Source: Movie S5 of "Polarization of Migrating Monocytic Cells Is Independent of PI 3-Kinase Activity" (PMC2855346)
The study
The authors set up the human monocytic cell line THP-1 as a model for chemotaxis and study receptor distribution, receptor activation and PI 3-kinase activity in cells exposed to a gradient of attractant from a micropipette.

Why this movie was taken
It shows primary cells for comparison. Freshly isolated human neutrophils (labelled in the opening frame) are exposed to 10 µM f-Met-Leu-Phe; freshly isolated human monocytes are exposed to CCL2 (100 nM in the caption; one passage of the text says 10 µM). The tapered object is the pipette releasing the attractant; it is moved during filming to reverse the gradient. Images are transmitted light (DIC), greyscale, with no fluorescent marker, one frame every 3 s. The two cell types appear to be shown one after the other. The printed clock (apparently min:s) reads 00:00 in the first frame and 08:15 in the last, and probably restarts between parts. No scale is given.

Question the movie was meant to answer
How do the shape, front-rear orientation and direction of movement of each cell type respond when the attractant source is moved?

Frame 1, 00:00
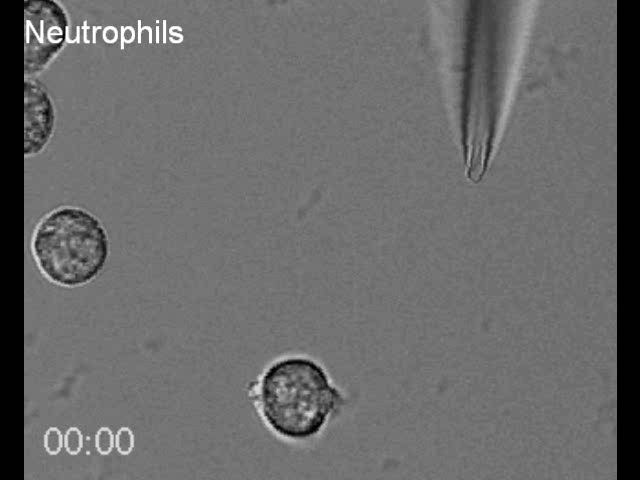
These human neutrophils are still essentially unpolarised, with no front committed toward the pipette. The four visible cells are round or nearly so, two of them cut off by the field edge, and granular cytoplasm fills each out to its margin with no broad lamellipod or tapered tail. The cell nearest the tip, roughly four cell diameters away, is the exception: it bears small ruffled protrusions on two nearly opposite sides, neither clearly aimed at the source. That probably reflects weak, undirected actin activity, either spontaneous or an early response to attractant. DIC cannot show f-Met-Leu-Phe itself, so I can't tell whether a gradient has reached the cells.

From other work, neutrophils sense this bacterial-type peptide through formyl peptide receptors spread over the whole surface. Receptor-activated Gi signals through PI 3-kinase and Rac to drive actin assembly on the side seeing more peptide, while RhoA and myosin II contract the rear. This lets a neutrophil crawl toward bacteria or damaged tissue.

Moving the pipette will test how fixed that polarity is. A cell may keep its front and steer it through a U-turn, or dissolve it and build a new one from its former side or rear.

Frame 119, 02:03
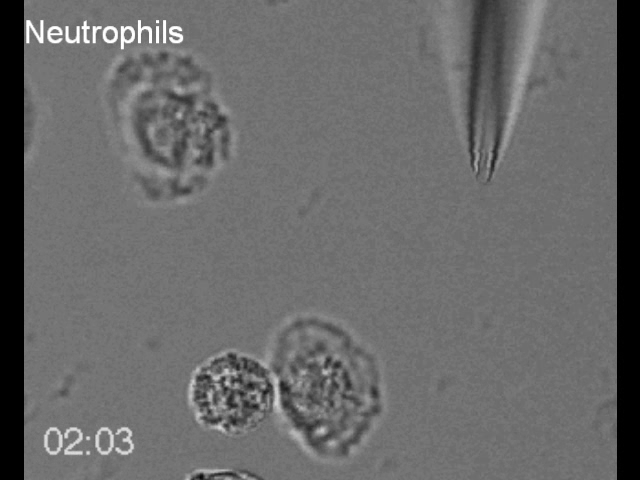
These neutrophils have switched from round to adherent and spread, most likely because f-Met-Leu-Phe has reached them, but none has yet crawled clearly toward the tip. The cell closest to the pipette at the start was ruffling around much of its margin by 00:21. From about 01:03 it pushed out a thin, granule-poor lamella that is now broadest on its pipette-facing half, while its granular body has shifted only slightly. That fits receptor-driven Rac and Arp2/3 actin assembly, with activated integrins probably gripping the glass.

The second cell was smooth and round until about 00:20, then ruffled on its trailing side by 00:27 and all around by 00:39, while still moving. It settled by about 00:48 after travelling more than a diameter. It headed much the same way as the newcomer that later reached the first cell, still round, so both were probably drifting on a shared flow, and the second cell's ruffles may have helped it catch hold. Its lamella then appeared first on the side away from the pipette, so spreading need not follow the gradient. With the pipette essentially unmoved, reversal remains untested.

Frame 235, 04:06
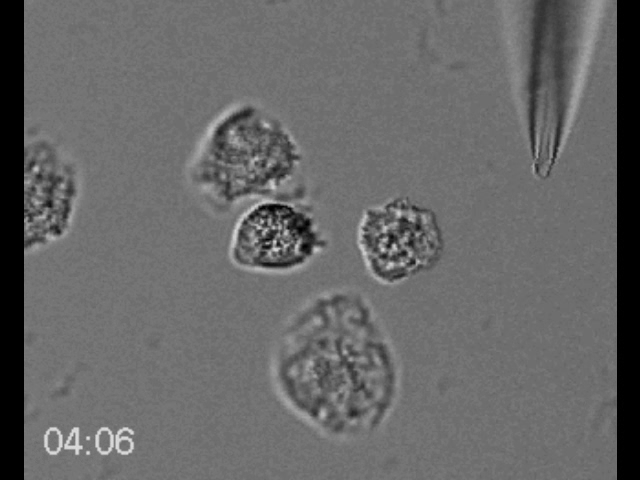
The neutrophils are polarising toward the f-Met-Leu-Phe source, but the clearest front does not last. The upper spread cell dismantled its lamella on the side away from the pipette, kept ruffles facing it, and had a smooth, rounded rear by 03:03. Its granular body then advanced by over half a cell diameter. This fits Rac-driven actin at the front, with RhoA and myosin II probably contracting the rear. From about 03:36 the front sheet opened gaps and broke up, leaving only a small patch by 03:51 and short projections now. A compact cell had pressed against it from about 03:24, and the pipette backed off by less than a cell diameter from the same time, so contact or falling attractant could have undone the front.

The round newcomer skirted the first cell and neared the tip. The compact cell behind it, trailing a small knob that resembles a uropod, covered about a diameter every 25 s, along the line the earlier moving cells first took rather than straight toward the tip. Flow probably carried these loosely attached cells, with contacts deflecting them. The first spread cell scarcely advanced, perhaps held by adhesion, but its lamella keeps remodelling. The gradient has not been reversed.

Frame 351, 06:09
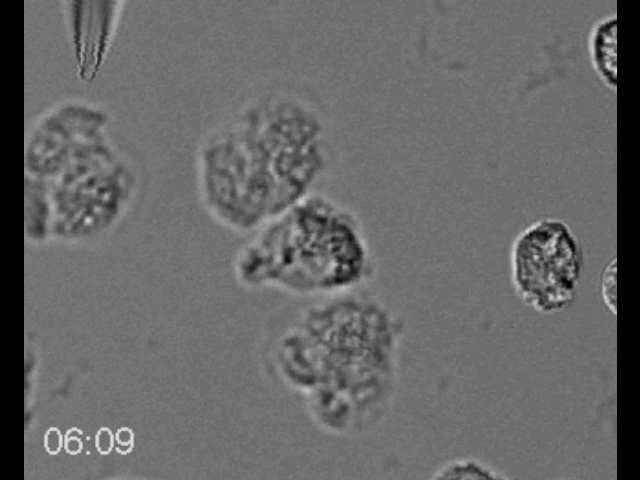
The neutrophils are reorienting to a reversed f-Met-Leu-Phe gradient, within about a minute of the pipette crossing to their other side between 04:45 and 05:06. The upper cell had just thrown out a lamella toward the old source. It kept that lamella at 05:06, then replaced it with one at its top by 05:27 and spread toward the new source by 06:09, so its front seems to have swung round its margin. The left cell, which had been spreading toward the old source, withdrew that arm by 05:54 and spread toward the tip.

The first spread cell lost its old-side lamella between 05:12 and 05:30 and bulged a lobe from its formerly smooth trailing edge, facing the tip, but did not advance and drew the lobe back by 06:09. The compact cell also began to flip: its smooth rear became granule-poor and lobed from 05:27, while its old front smoothed. By 06:09, however, ruffles had returned on the old side and the other end had narrowed like a tail. Probably Rac and actin assembly relocate as receptor occupancy changes, but these new fronts were not stabilised.

A round cell crossed several diameters in under 30 s, partly out of focus, and others moved away from the pipette, so flow carries loose cells here.

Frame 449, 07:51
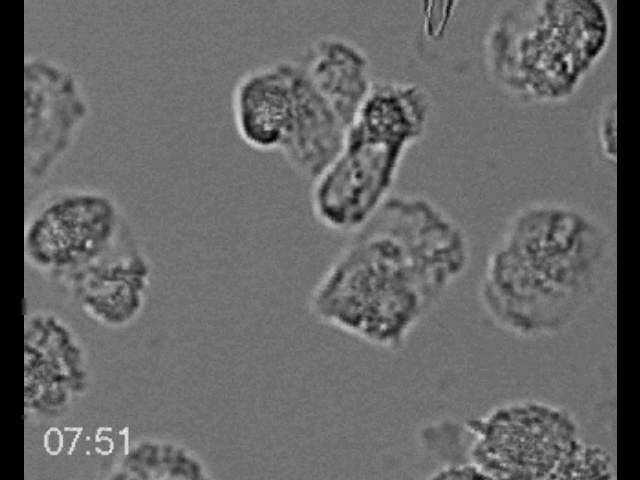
The neutrophils are turning again and now crawling, after the f-Met-Leu-Phe source crossed to their other side between 06:36 and 06:48 and later moved a little further. The compact cell gives the clearest response: it elongated from about 07:00 and by 07:51 had a ruffled front facing the tip, a narrow waist and a smooth, rounded rear. Probably Rac-driven actin pushes that front while RhoA and myosin II squeeze the sides and tail. Its knobbed process had retracted by about 06:30 and it was already ruffling on the opposite side, so the moved source probably reinforced a front that had begun to form rather than starting one.

The first spread cell finally advanced, by most of a cell diameter, behind a thin lamella and with a straight trailing edge. The upper cell pushed a lobe out of its own margin toward the source from about 06:51, and its granular mass lagged behind as a rounded rear. Responses remain uneven: the round cell at right began flattening by 06:36, before the source crossed, and ended spread almost radially, while the left cell's lobe points sideways to the gradient.

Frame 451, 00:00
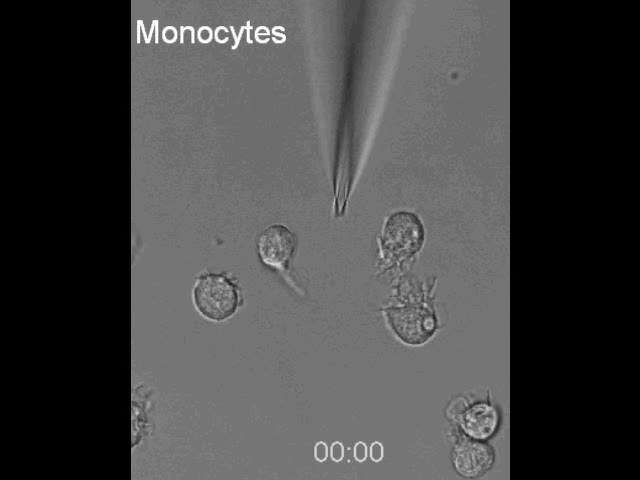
This is a new experiment: freshly isolated monocytes facing CCL2, several of them already polarised at clock zero, unlike the mostly round neutrophils at their start. The left cell has small ruffles on its upper and tip-facing sides and a smooth opposite margin. The lower of the two right-hand cells bears a spiky, ruffled front roughly toward the tip over a smooth, rounded rear, and the lower-right pair also ruffles partly that way. CCL2 may therefore have been acting before the clock began, probably through CCR2, Gi, PI 3-kinase and Rac-driven actin, though spontaneous ruffling is possible.

Alignment is imperfect: the upper right-hand cell ruffles toward its neighbour more than the tip, so contact could contribute. The cell left of the tip is round with a long thin tail angled away from the source, probably a uropod or a poorly detached rear, but a single frame cannot show which way it is moving. Whether these fronts steer or are rebuilt awaits pipette movement.

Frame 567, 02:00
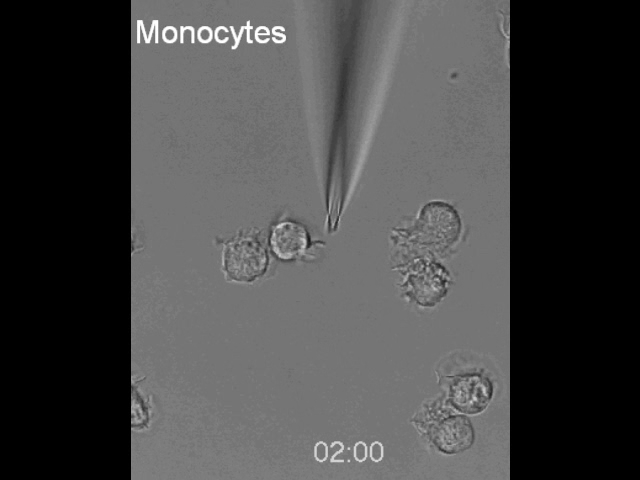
These monocytes relocate their fronts within about a minute of each change in the CCL2 source, apparently by dissolving one front and rebuilding another. The upper right-hand cell shows this best. At 00:18, with the pipette newly shifted to its upper right, it still ruffled on the side near its neighbour, but by 00:39 it ruffled toward the tip, and by 01:00 it was elongated with a smooth rear. After the pipette returned by 01:21, it rounded up by 01:39, then rebuilt ruffles on its tip-facing lower left by 02:00. Probably PI 3-kinase and Rac activity fell at the old front and rose at a new one, with little fixed polarity. Its neighbour's ruffles also switched sides, so contact may still contribute.

The left cell elongated before the pipette came back and crawled about a diameter in all, rather over half of it after the return, until it met the formerly tailed cell and rounded up. That cell had pulled in its tail by about 00:27, probably by myosin II contraction. It then ruffled away from or beside the source before extending a small process toward it.

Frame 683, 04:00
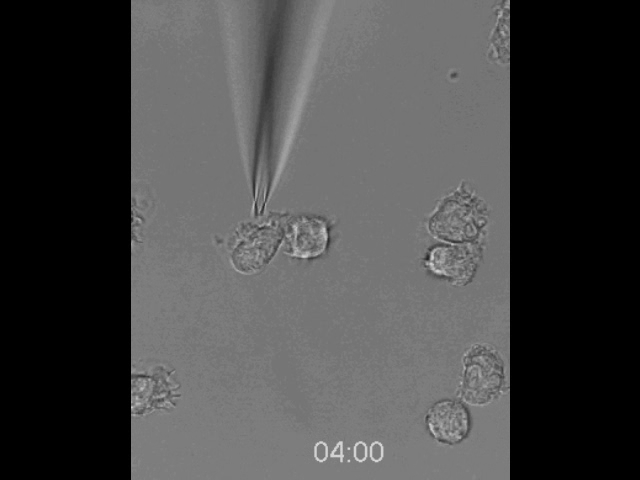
These monocytes reverse polarity again as the CCL2 source passes to their other side, by making a front where the rear had been rather than turning round. The upper right-hand cell crawled toward the source with a ruffled front until 02:18. With the tip across it by 02:39, it still ruffled on the old side, lost that front and rounded up by 03:00, and by 03:21 extended a large ruffled front from its formerly smooth side. It then advanced about a cell diameter. Its neighbour had new ruffles while the old ones persisted, so the two fronts can briefly coexist. Those new ruffles started at the shoulder touching the upper cell by about 02:27, before the tip had crossed, so contact may have helped to start them.

Probably Gi, PI 3-kinase and Rac signalling follows the new receptor occupancy while the old front starves. The left cell became waisted by 03:21, perhaps by myosin II contraction; with the pipette above it at 04:00, it is elongated, with ruffles toward the tip and a smooth rear. The right-hand cells have not clearly followed this latest move, and the lowest has rounded up.

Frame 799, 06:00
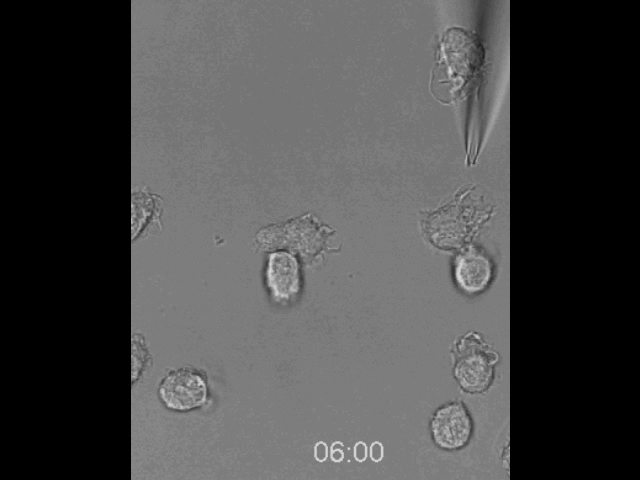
These monocytes keep retargeting their fronts as the CCL2 source moves, by steering as well as rebuilding, so the earlier rebuilding account was too narrow. The left cell kept one front. With the tip to its right from 04:18, it bent from upward to rightward, then spread a broad ruffled lamella ahead of a narrower tail by 06:00.

The upper right-hand cell advanced toward the tip with a ragged front at 05:00. The pipette then crossed to its other side. It still ruffled on the old side at 05:21, but built ruffles toward the new source by 05:42 and a large front by 06:00. Probably Rac-driven actin assembly shifts along a connected front when the turn is modest, but restarts opposite after a reversal.

Both partner cells responded only briefly. From about 04:20 each protruded on its tip-facing side, but the protrusions rose out of focus and the cells rounded, probably losing their grip; both are compact now despite short bouts of renewed protrusion. The lower-left cell spread a thin lamella by 04:39, then rounded up by 05:42 after the source moved away, perhaps because CCL2 there had fallen.

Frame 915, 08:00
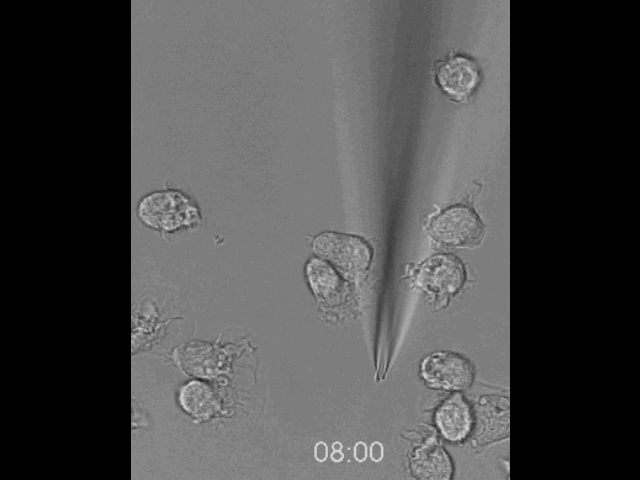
The monocytes now converge on the CCL2 source from several sides, after the pipette swept down between them from 06:18 and settled below the middle pairs by about 07:21. The cell entering at lower left crawled over a cell diameter toward the tip and spread a broad, thin lamella ahead of its granular body. Its compact neighbour began ruffling toward the source by 07:00. The partner cells in both middle pairs also regained ruffles, and the left one is now elongated with a tip-facing lamella over a smooth rear. Their earlier compact state was therefore a reversible pause, not lasting loss of responsiveness.

The left cell of the earlier notes withdrew its tail by 06:39 and swung its ruffles downward. The upper right-hand cell carried opposing ruffled ends around 07:00–07:21, then compacted, leaving thin strands that are probably retraction fibres. Probably its old and new Rac-driven fronts competed without a clear winner, although contact with its partner could also have blocked it.

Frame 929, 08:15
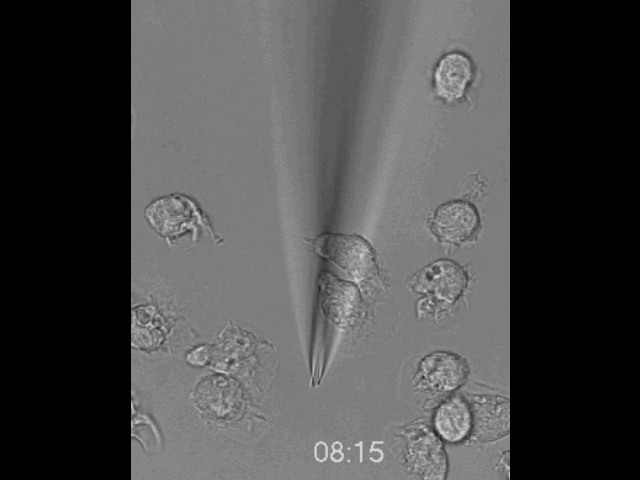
These monocytes are still carrying out responses to the earlier CCL2 position as the movie ends. The pipette began moving left only after 08:06, by about a cell diameter at 08:12 and still going at 08:15, too late to judge a new reorientation. The upper cell of the middle left pair pushes ruffles down and rightward from a narrowed, rounded rear, still aimed nearer the old tip. The lower-left spread cell advances its broad ruffled front ahead of a small knob on a narrow neck, probably a uropod squeezed by myosin II. Its compact neighbour flattens step by step from 08:00, which shows how fast a rounded monocyte can spread again: within about 10 to 15 s.

The cell near the left margin extends a narrow process broadly toward the source. The right-hand partners have separated, leaving a thin strand, and the lower one keeps its front toward the tip. Across the movie, monocytes combine steering with front rebuilding, usually within about a minute; neutrophils also redirected, but unevenly. Actin and PI 3-kinase activity remain inferred here.

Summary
Leukocytes crawl by making an actin-rich front where attractant receptors are most occupied and contracting the rear. From other work, Gi, PI 3-kinase and Rac drive the front, while RhoA and myosin II drive the rear (PMC3808352 for Rac and RhoA in neutrophils); DIC shows only the resulting shapes. PI 3-kinase may not be essential here: in the same study's wortmannin movie, a THP-1 cell still built a broad front toward a moved pipette. The neutrophils began mostly round, spread by 02:03, and polarised toward f-Met-Leu-Phe, though the clearest front broke up by 03:51. The pipette crossed them between 04:45 and 05:06. The upper cell kept its old lamella at first, then extended new ones, and by 06:09 it had spread toward the new source. After the source crossed back between 06:36 and 06:48, a compact cell had a clear front, waist and rear by 07:51.

Several monocytes were already ruffled at their 00:00, and they followed repeated CCL2 moves. Fronts were rebuilt on the opposite side around 02:39–03:21 and 05:21–06:00, and steered in the left cell from 04:18. Some cells rounded up, then recovered and converged on the source by 08:00.

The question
The movie answers it partly: clearly that fronts relocate, less clearly how the cell types differ. Monocytes usually redirected within about a minute, with first new ruffles often after 20–35 s. After reversal, the upper right-hand cell lost its old front, sometimes rounded up, and advanced from its former rear (02:18–03:21), or built a new front there (05:21–06:00). The left cell kept its front and bent through a smaller turn (04:18–06:00). In neutrophil-like HL60 cells, weakly polarised cells reorient while the rear of strongly polarised ones resists new input through myosin II (PMC8595366); frequent rounding may keep these monocytes easy to reverse. Neutrophils also redirected, by moving a front around the margin (upper cell, 05:06–06:09) or starting one at the old rear that did not last (first spread and compact cells), with crawling most evident at 07:51. Attractants and possibly doses differ, few cells are seen, contacts and flow-borne drift interfere, and the last pipette move comes too late to judge.

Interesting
1. Monocytes can carry two opposing fronts (about 02:42 and 07:00–07:21), and one compacted afterwards. Competing Rac-driven fronts might inhibit each other through membrane tension, as proposed for neutrophils (PMC4900667). I am moderately sure of the shapes, not the mechanism. The study already follows PIP3 during reversal; image a Rac reporter and membrane tension while switching gradients under controlled flow.

2. Touching monocytes often responded unequally: at 06:00 one partner in each middle pair was spread and the other compact, although both compact cells had briefly protruded toward the source from about 04:20 and had ruffles again by 08:00. Contact could suppress protrusion, or one cell could shield or lift its partner. Confidence is low to moderate. Compare isolated and paired cells, and image their attachment by interference reflection.

3. The upper right-hand monocyte left strands near 08:00, and a fibrous patch remains above it at 08:15. These are probably retraction fibres, perhaps with shed membrane, marking incomplete detachment. I am moderately sure of fibres and unsure of shedding. Label the membrane and integrins, and test myosin II or integrin inhibitors.

